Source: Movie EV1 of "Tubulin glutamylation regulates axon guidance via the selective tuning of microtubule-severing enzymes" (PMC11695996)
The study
The authors reduce or remove microtubule-severing enzymes (p60-katanin, spastin) and tubulin-modifying enzymes in zebrafish embryos, and examine spinal motor axons and larval swimming.

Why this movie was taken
It is the live-imaging companion to the stainings of fixed larvae after p60-katanin knockdown. Two panels are shown side by side: left, a larva injected with control morpholino (MO Ctl); right, a larva injected with the lower dose (1.3 pmol) of a morpholino blocking p60-katanin translation. Both are Tg(Hb9:GFP), so motor neurons express GFP (shown in white). The larvae are anaesthetised and embedded in agarose. Spinning-disk confocal, 40x objective; z-stacks about 80 µm thick with 1 µm steps, every 8 min, stated as 40 to 72 hours post-fertilisation. There is no running clock in the frames shown. Arrows added by the authors point at dorsal nerves. Orientation is not stated for the movie; the matching figure is a lateral view of the trunk, anterior to the left. Scale bar 20 µm.

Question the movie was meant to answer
How does the dorsal motor nerve grow out over time in the control and in the p60-katanin morpholino larva, and does it differ between them?

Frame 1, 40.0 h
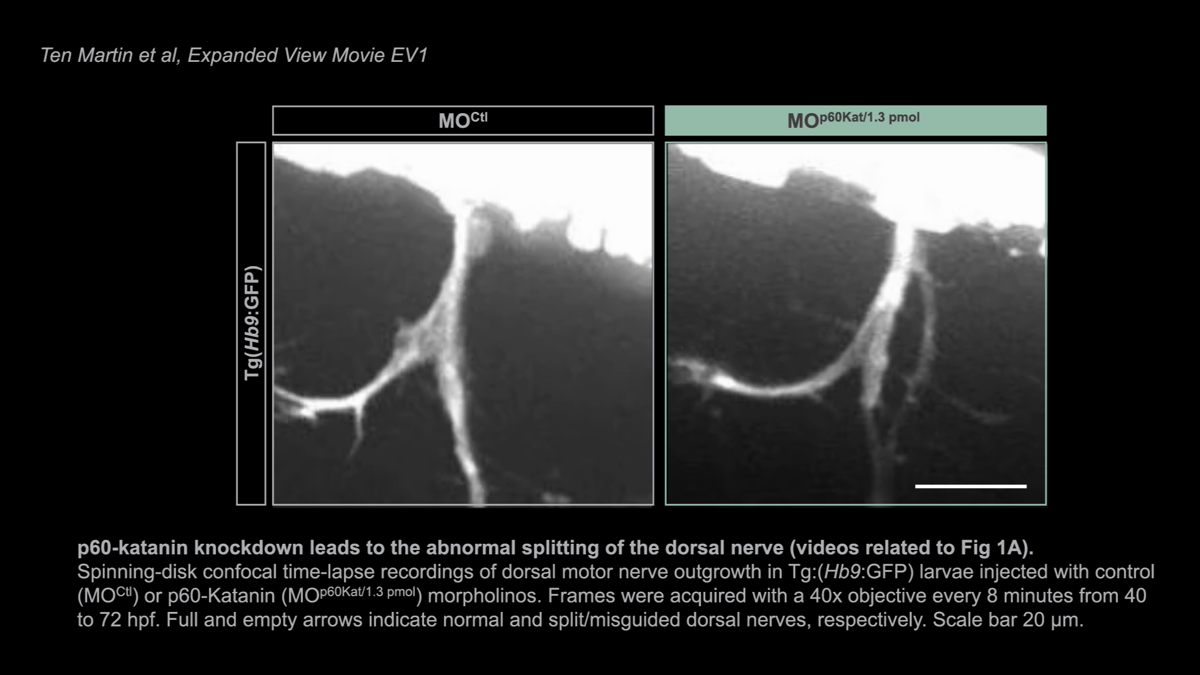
Spinal motor neurons are building the nerves that connect the cord to one trunk muscle segment. GFP under the Hb9 promoter fills their somata and axons, so the saturated mass is presumably spinal cord, and a bundle leaves it as a common root. In zebrafish, pioneer axons share this exit, then diverge at choice points toward dorsal, ventral and rostral muscle, and secondary motor axons follow. Growth cones steer by remodelling microtubules. p60-katanin cuts microtubules, creating ends that can shrink or regrow, so the knockdown tests whether axons need it to grow, stay bundled and choose their path.

At the first time point, both larvae have already extended a root that forks. In the control, axons fan apart at the fork into two compact fascicles: one continues away from the cord, the other curves to the side and carries a short twig. In the morphant the fork is similar, but a thin fascicle leaves the root near its exit, runs alongside and converges on the main bundle, while a fine process strays to the other side. Axons are therefore less tightly gathered here, though this could be normal variation between segments. No arrow yet marks the dorsal nerve, and I cannot securely identify it; the curved branch could be rostral, and early dorsal axons may be hidden by cord fluorescence.

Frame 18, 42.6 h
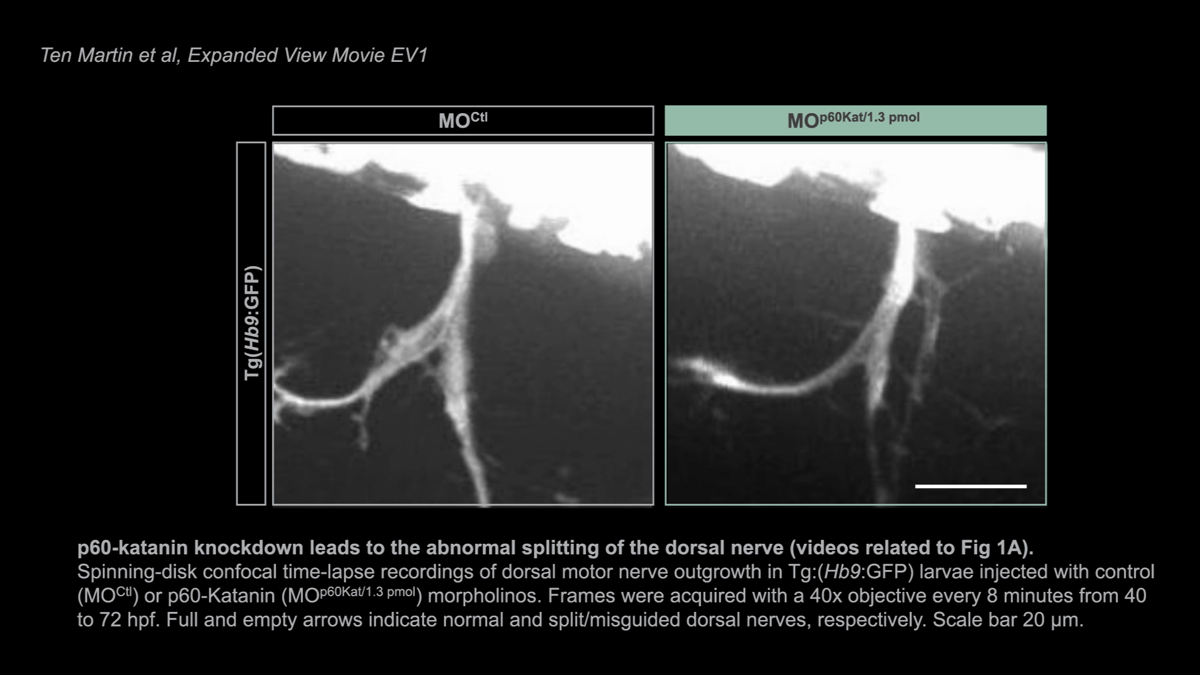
Axons at the control fork are exploring rather than lengthening the nerve. Where the bundle splits, it pushes out short, ragged protrusions: one on the outer side of the curved fascicle extends over the first hour and then shortens, while finer ones fill the angle between the branches around 42 h and have largely withdrawn by 42.6 h. The twig keeps its place while its tip changes shape, as a growth cone would. The two main fascicles hold their course, so the motile activity sits at the choice point. Probably later-growing axons are sampling routes there with actin-driven filopodia, of which only those stabilised by microtubules would last.

In the morphant, the main fork is stable but the parallel fascicle is probing. From about 41 h its shoulder, close to the exit, puts out a faint straight thread that is distinct by 42.1 h and still present at 42.6 h, spanning roughly 12 µm to the cord's edge on the side away from the curved branch. It could be an early dorsally directed filopodium, so protrusion clearly continues after the knockdown, but nothing thickens along it yet. The stray process further from the cord remains. Loose bundling therefore still describes this side of the root, and neither larva shows an established dorsal nerve.

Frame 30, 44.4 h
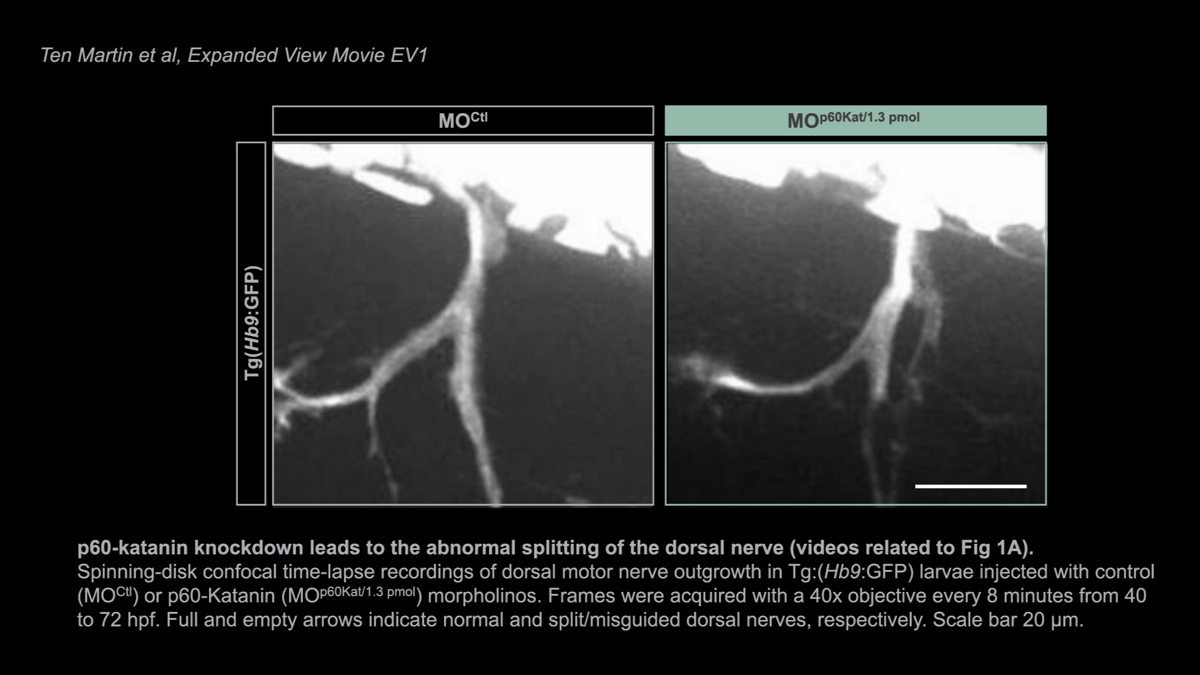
The control nerve is tidying its fork and starting to lengthen a side branch. Protrusions on the curved fascicle and in the angle of the fork are still active at 43.2 h. They shrink to a single fine strand by 44.1 h, and by 44.4 h both branches have smooth edges. Either unsuccessful filopodia retracted or the exploring growth cones moved on along the fascicles; GFP in every axon cannot separate these. The twig, nearly constant until 44.1 h, lengthens to about 18–20 µm by 44.4 h, and its tip becomes slender. This fits a growth cone switching from sampling to advance, probably as microtubules fill the new shaft. Its target is unclear.

In the morphant, the thread toward the cord's edge is lost by about 43 h, and the parallel fascicle changes form instead. Its half nearest the exit broadens from 43.8 h and by 44.4 h is a frilly patch against the root, while the half further out thins to a strand still separated by a gap. Axons or growth-cone membrane are probably gathering near the exit rather than running on alongside the root. Two thin strands continue beyond the fork. A dorsal nerve remains unidentifiable in both larvae.

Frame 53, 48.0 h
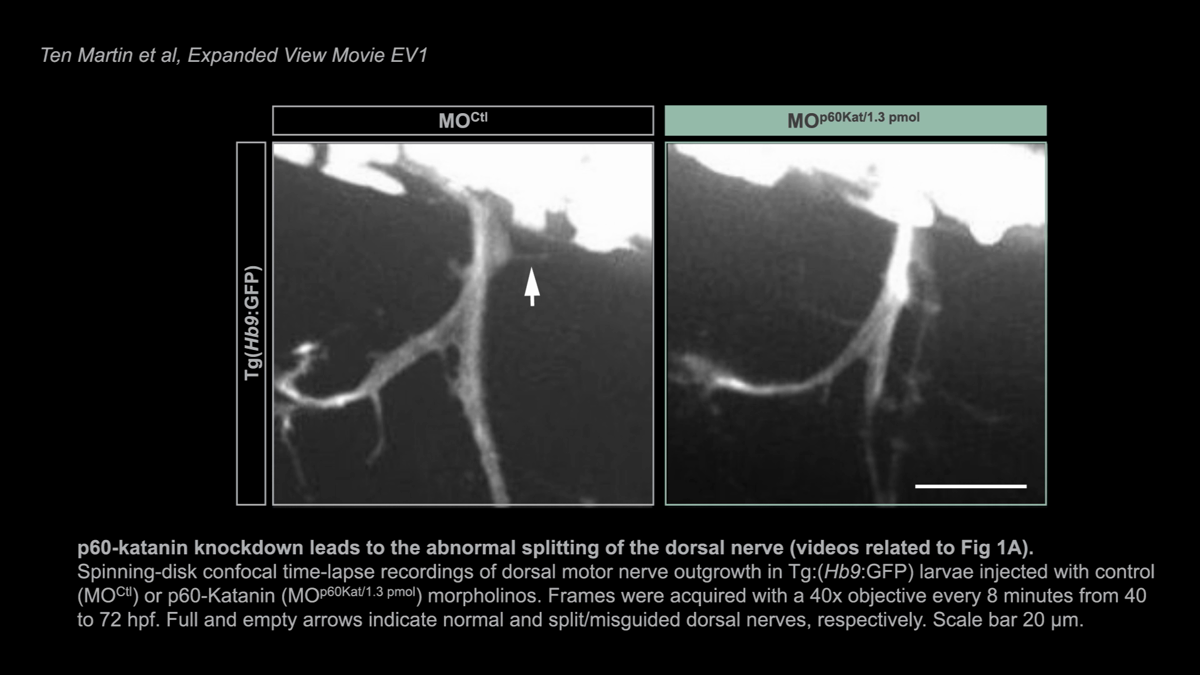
The control larva is starting its dorsal nerve, which the authors' arrow now identifies. The arrow appears at about 45.8 h, before any process is clear; only a barely visible thread follows at 46.3 h, and by 47.7–48.0 h a thin process of some 8 µm runs along the cord's edge, opposite the curved branch. That branch is therefore not the dorsal nerve, and is probably rostral. The process leaves from a rounded swelling on the root that predates it by hours. By 46–48 h the swelling has an oval outline with a brighter rim, so it may be a weakly labelled cell rather than paused growth cones. Probably one or a few axons lead.

At the fork, protrusions re-form between the branches from 45.4 h and persist. The twig holds its new length until about 47 h, then shortens to roughly 13 µm with a bent tip, so its advance was not secured.

In the morphant, the patch beside the exit becomes a growth-cone-like front with a bright, hooked tip around 45–46 h, then dims and narrows by 46.7–48 h. The outer part of the parallel fascicle is now a faint, beaded strand, still separate. The front lies on the side where the control dorsal nerve leaves, but no process advances from it and no arrow marks it.

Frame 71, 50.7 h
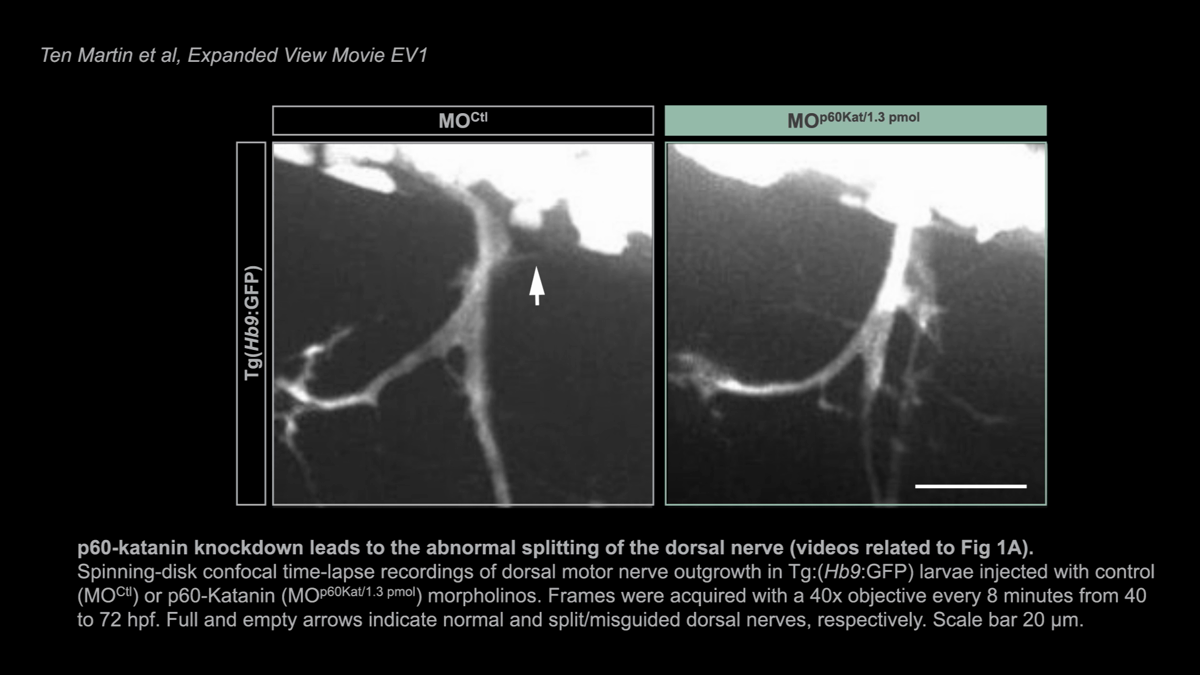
The control's first dorsal process is unstable, extending and collapsing along one line, while the morphant's axons mass again beside the root. In the control, the process seen at 48.0 h is gone by 48.3–48.7 h although the root stays sharp. It returns at about 49 h and reaches roughly 10 µm by 49.5–50.7 h. A leading growth cone is probably sampling the same path repeatedly, with its shaft not yet stabilised by microtubules. The twig fades to a thread and then little more than a stub by 50.7 h. The curved fascicle's far end extends branches, one of them doubling back toward the root, so exploration is also active near its target muscle.

In the morphant, the front beside the root spreads again from about 49 h, around a darker rounded gap, and by 50.3–50.7 h its tip is bright and spiky, beyond what the slight brightening of this panel's display would explain. It lies on the side from which the control dorsal nerve leaves, so these could be dorsally bound axons that have not turned at the exit, though no arrow confirms it. Less severing might leave microtubules poorly remodelled for turning, but microtubules are not shown. The thin outer strand persists, and a short hooked twig on the curved fascicle shows that knockdown does not abolish branching.

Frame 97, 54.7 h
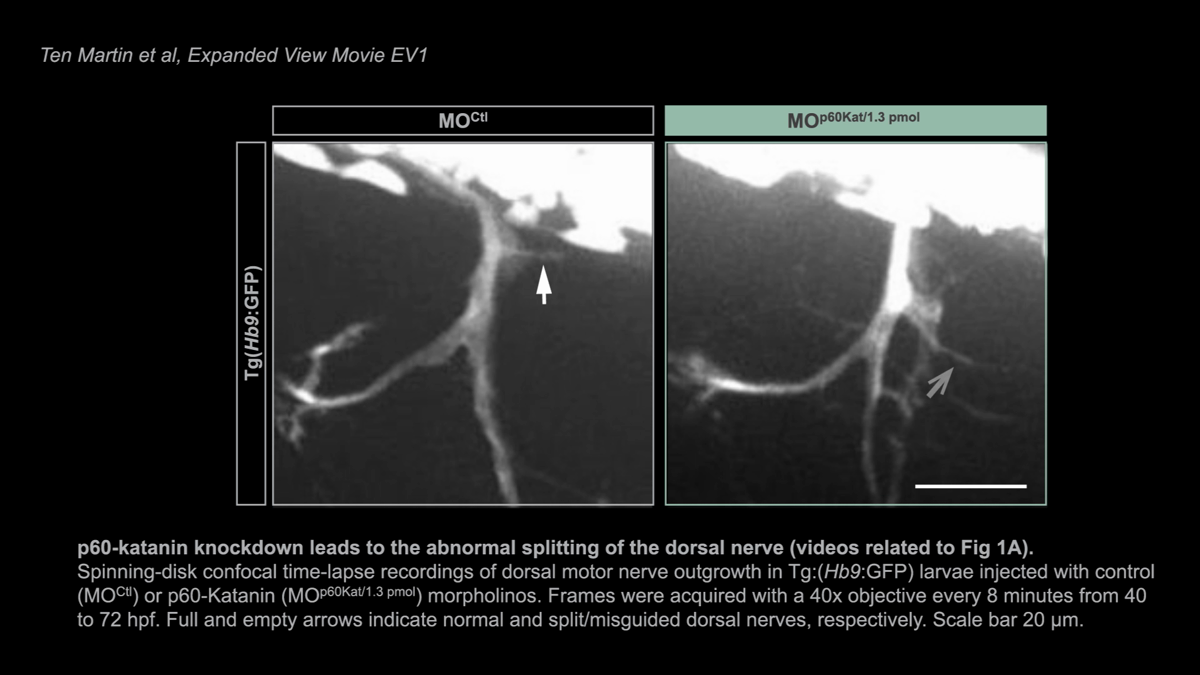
The morphant's massed axons change direction and send out a misdirected dorsal nerve, while the control's becomes more durable. From 52.6 h the bright knob beside the morphant root extends a straight process roughly parallel to the cord, about 8 µm long and thick by 53.8 h. By 54.4 h it has withdrawn, and another has grown from the knob's lower edge, slanting away from the cord. The authors' open arrow appears at about 54 h and marks this one, roughly 13–15 µm long by 54.7 h. A fine beaded thread points back toward the cord. Axons here can therefore start a more direct course but do not keep it. They also leave close to the fork, whereas control axons turn near the cord. Less severing may leave growth cones unable to stabilise microtubules in the favoured process; poor adhesion between axons could also contribute.

The control process almost disappears once more at about 51 h, re-forms by 52 h and from 53 h is seen steadily, reaching about 11 µm on its straight path, perhaps as followers join. A dim rounded body becomes visible under its base from about 51 h. Curled protrusions burst out at the control fork at 53.9–54.2 h and are gone by 54.7 h.

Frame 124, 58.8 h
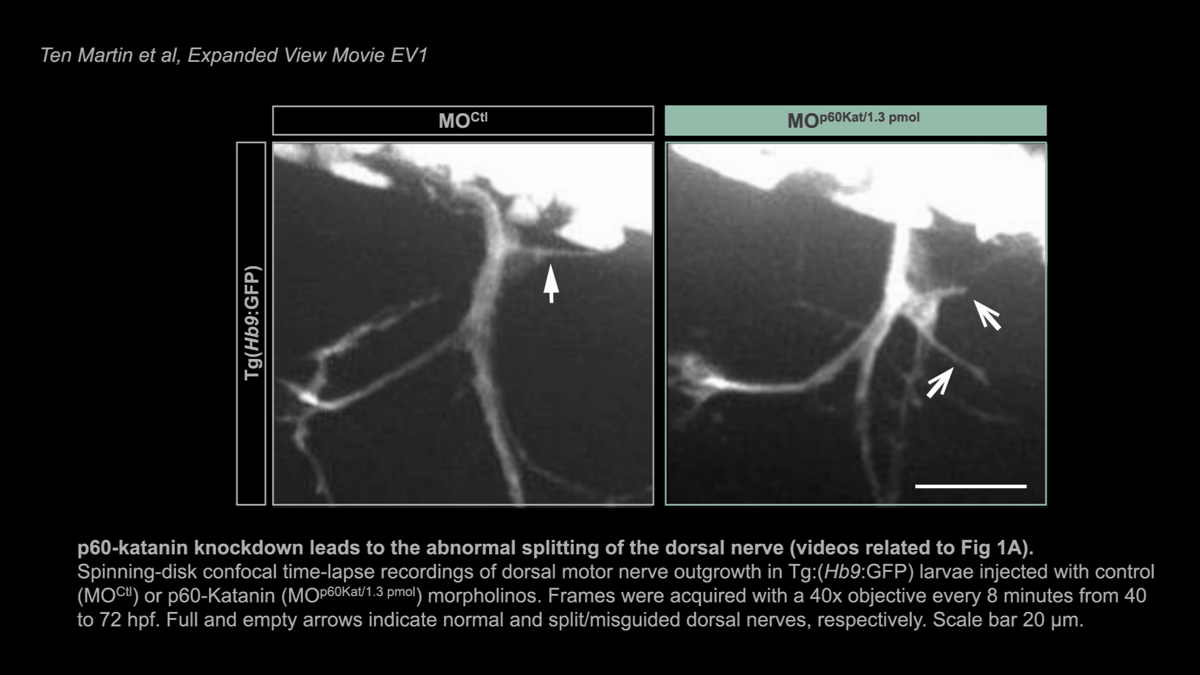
The morphant's dorsal axons are trying two routes, neither yet secure, while the control dorsal nerve lengthens along one. The slanting process briefly carries a thin extension more than 20 µm long at 55.2 h, then retracts to a stub by 56.5–57.0 h. Over the same time the thread toward the cord, marked by a second open arrow from about 55 h, thickens into a blunt branch. The slanting process then regrows to about 14 µm by 58.8 h, beside a second branch of roughly 8 µm. Both arise from the same knob, so misdirection alone is too simple a reading: the nerve is splitting. Material may be shifting between the two, or different axons may be choosing different paths. Low severing could leave growth cones unable to favour one microtubule-filled side, but that is a guess.

The control process fades at 56.2 h, then reaches some 16 µm and brightens, probably as followers join. It meets the cord's glare, which hides its tip. Strands at the control fork withdraw by 58.1 h. One distal branch of the curved fascicle doubles back toward the root and by 56.4 h ends only about 6 µm short of it, so these axons retrace their route instead of only growing outward.

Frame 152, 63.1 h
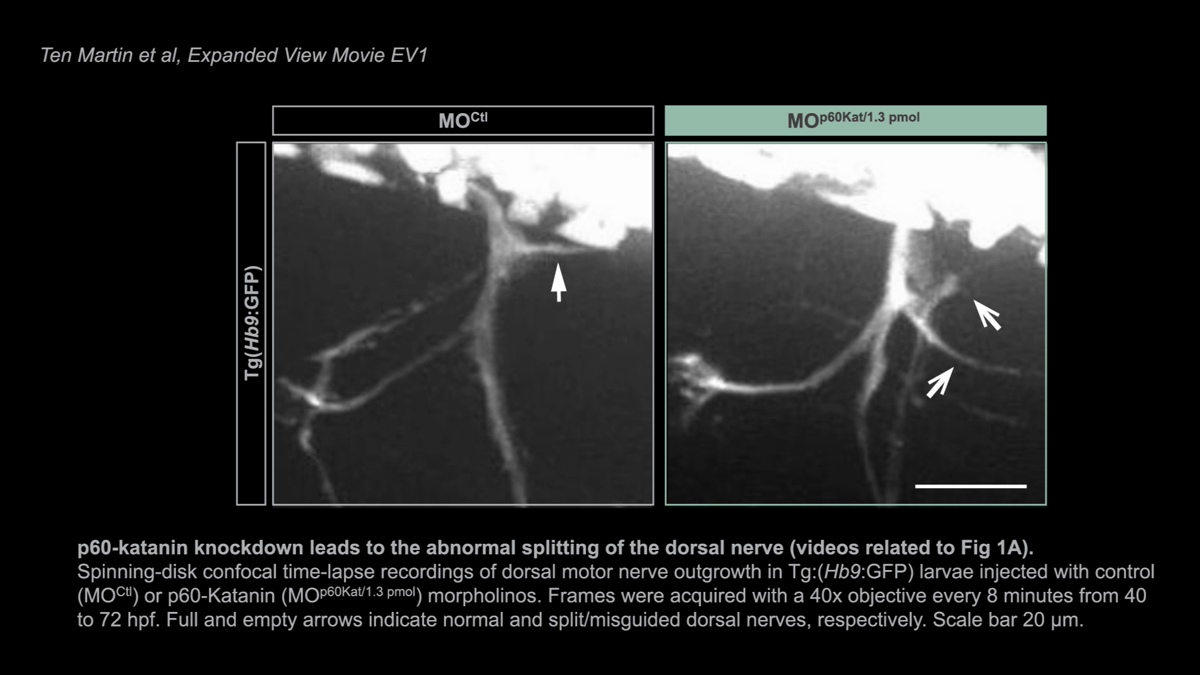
The control dorsal nerve is consolidating along one route, while the morphant's splits into two unequal branches. The control process changes little in visible length, its tip hidden against the cord, but its base broadens into a wedge by 62–63 h, probably as followers turn at the same exit. The dim rounded body persists under the base until the wedge covers part of it.

In the morphant, the knob resolves into diverging fascicles. The slanting branch is now sustained, lengthens to roughly 22–24 µm and bends to run more parallel to the cord. The other becomes shorter and blunter and turns toward the cord. Growth cones therefore still advance and steer, but do not converge. The shorter branch now appears continuous with the parallel strand, so separate axon groups may feed the two routes, though overlap in depth could mimic this.

In the control, the branch that doubled back from the curved fascicle now appears to meet the root, by 60–62 h, closing a loop with the curved fascicle.

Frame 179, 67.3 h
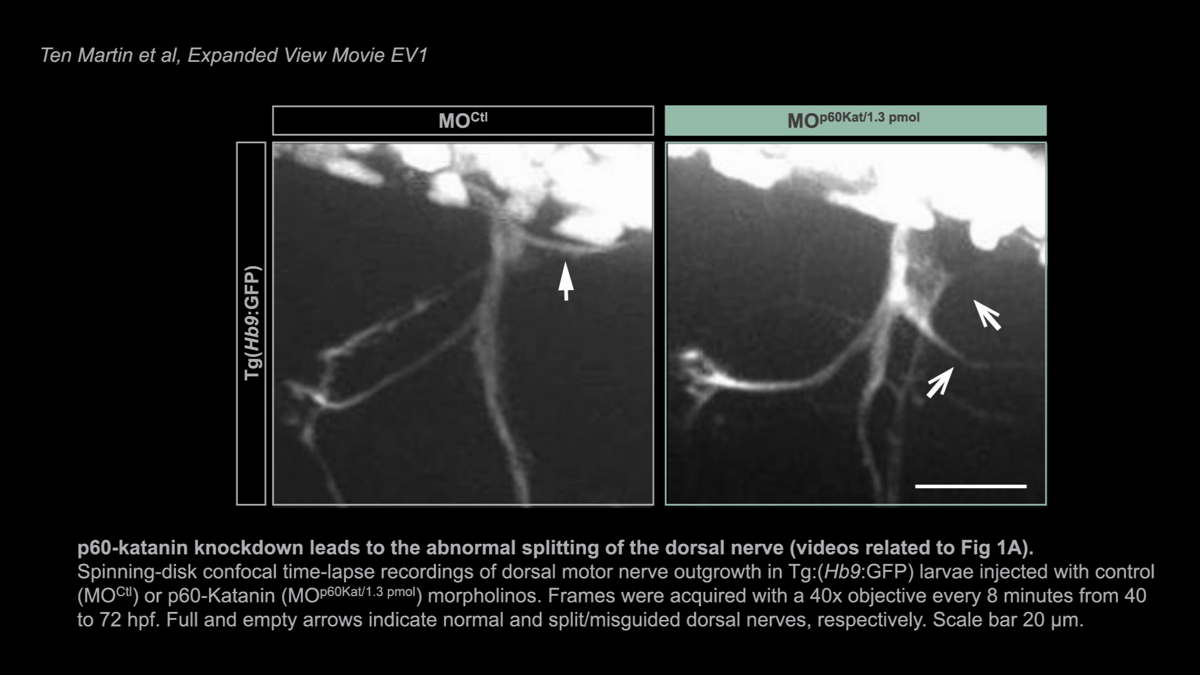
The control axons are tightening their dorsal nerve into a single fascicle, while the morphant's stay split. The control process starts as a broad wedge, is uneven and double at its base around 64–66 h, and by 66.6–67.3 h is a smooth arc leaving the root closer to the cord. Axons probably zip together by adhesion and straighten under tension. The cord's glare hides the tip, so advance beyond it cannot be judged. The dim rounded body stays beside the root as the nerve pulls clear of it, which favours a weakly labelled cell over a growth cone.

In the morphant, the shorter branch spreads into a hazy patch between itself and the root, looking like a loop around a dark rounded centre from about 63.5 to 66.6 h, as if growth cones were circling or wrapping a cell. It gains little reach. The slanting branch persists, but its bright part shortens to little more than half at 66.0 h before extending again, perhaps as a follower withdraws and returns along a thin leading axon. Four more hours without merging suggests that the split is not a brief exploratory state, though one segment cannot show whether the fault is steering or adhesion.

